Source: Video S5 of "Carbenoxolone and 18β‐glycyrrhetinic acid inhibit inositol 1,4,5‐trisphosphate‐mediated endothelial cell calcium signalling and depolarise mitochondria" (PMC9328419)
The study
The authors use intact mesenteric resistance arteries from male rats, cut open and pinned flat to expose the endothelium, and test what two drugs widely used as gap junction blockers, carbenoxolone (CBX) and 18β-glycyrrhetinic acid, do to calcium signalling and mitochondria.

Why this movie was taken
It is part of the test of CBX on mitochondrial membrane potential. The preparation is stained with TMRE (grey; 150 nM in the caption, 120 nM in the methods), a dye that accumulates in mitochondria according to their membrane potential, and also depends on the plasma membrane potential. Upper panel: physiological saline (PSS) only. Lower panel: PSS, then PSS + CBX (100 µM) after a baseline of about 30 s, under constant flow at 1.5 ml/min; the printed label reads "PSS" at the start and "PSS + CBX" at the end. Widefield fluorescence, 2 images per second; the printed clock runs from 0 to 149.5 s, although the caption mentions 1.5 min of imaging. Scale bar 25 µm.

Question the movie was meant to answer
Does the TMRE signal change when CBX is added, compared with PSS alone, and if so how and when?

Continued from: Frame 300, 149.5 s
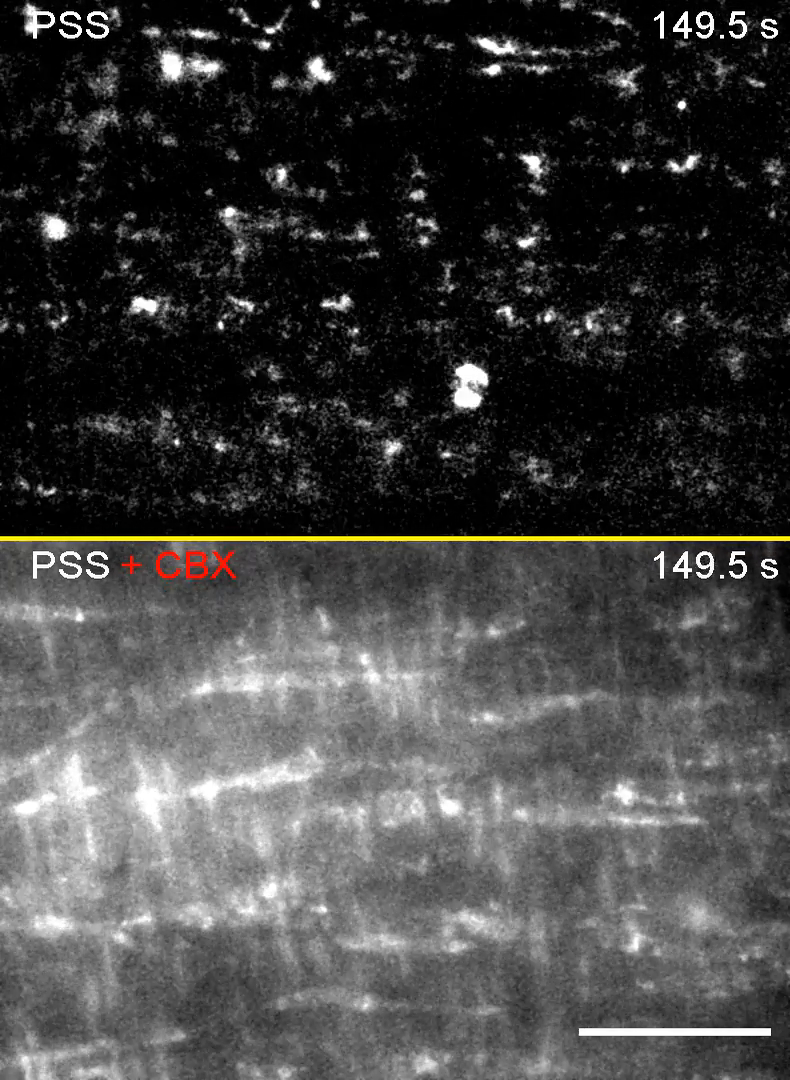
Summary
Endothelial mitochondria pump protons out of the matrix, and the resulting potential, which drives ATP synthesis and Ca2+ uptake, traps TMRE there. The preparation awaiting CBX dimmed for about 5 s as it settled, then held steady and began creeping up from about 20 s; the PSS-only tissue brightened slowly throughout. The label changed at 30 s, and diffuse signal then rose much faster, nearly evenly across the field, to a plateau at about 143 s. Until about 80 s mitochondria lost no contrast, gaining slightly as in PSS. They then faded one group after another, mostly between 85 and 115 s, neighbours at similar times, to about 60% of baseline. Several gave way to lens-shaped glows along the endothelial axis, probably the nuclear regions of cells filling with released dye. After about 115 s gains and losses balanced, and some mitochondria brightened again. PSS-only mitochondria showed no such loss and ended about 25% brighter. The sequence fits partial, uneven depolarisation, preceded by a haze whose source is uncertain.

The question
Yes: TMRE changes with CBX and not comparably in PSS. Diffuse signal steepens within seconds of the label change (38 s against the preceding baseline; obvious at 76 s), although a slow rise had begun about 10 s before it. Mitochondrial contrast falls later, from about 80 s (95 and 114 s). The later loss, with dye appearing beside the fading mitochondria, supports a fall in mitochondrial potential. The early haze does not by itself, because it comes without mitochondrial loss and slows when that loss begins. Plasma membrane potential, focus and drug fluorescence are not separated, and the delay to drug arrival is unknown. Each condition is one field, the brightest mitochondria are at the display limit, and the dark PSS display could hide a modest haze change. No uncoupler or washout is shown, so neither full depolarisation nor recovery after CBX can be judged.

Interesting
1. Diffuse signal rises for about 50 s before mitochondria fade, almost evenly over the field, and its rise slows as they fade. Drug or bath fluorescence, out-of-focus dye, or quenched dye brightening as it leaves could explain it. The order is fairly certain, the cause is not. Test with CBX on unstained tissue, non-quenching TMRE and a potassium-clamped plasma membrane.

2. Mitochondria fade at different times, neighbours closer together than chance, and later some brighten again (133 and 149.5 s). Cells may differ in respiratory reserve or drug exposure, and single mitochondria may flicker between polarised and depolarised states, perhaps through brief pore opening. I am moderately confident of the timing, less of the recovery, since local focus matters. Test with confocal stacks, cyclosporin A, and tracking of each mitochondrion during a graded uncoupler.

3. Lens-shaped glows of about 15 by 3 µm appear where mitochondria had lined the edges and ends (114 and 133 s). They are probably thick nuclear regions filled with released dye; my confidence is moderate. The crossing streaks gain little contrast of their own, so a smooth muscle response is not shown. Test with nuclear and cell-type markers in optical sections, and with endothelium-denuded arteries.

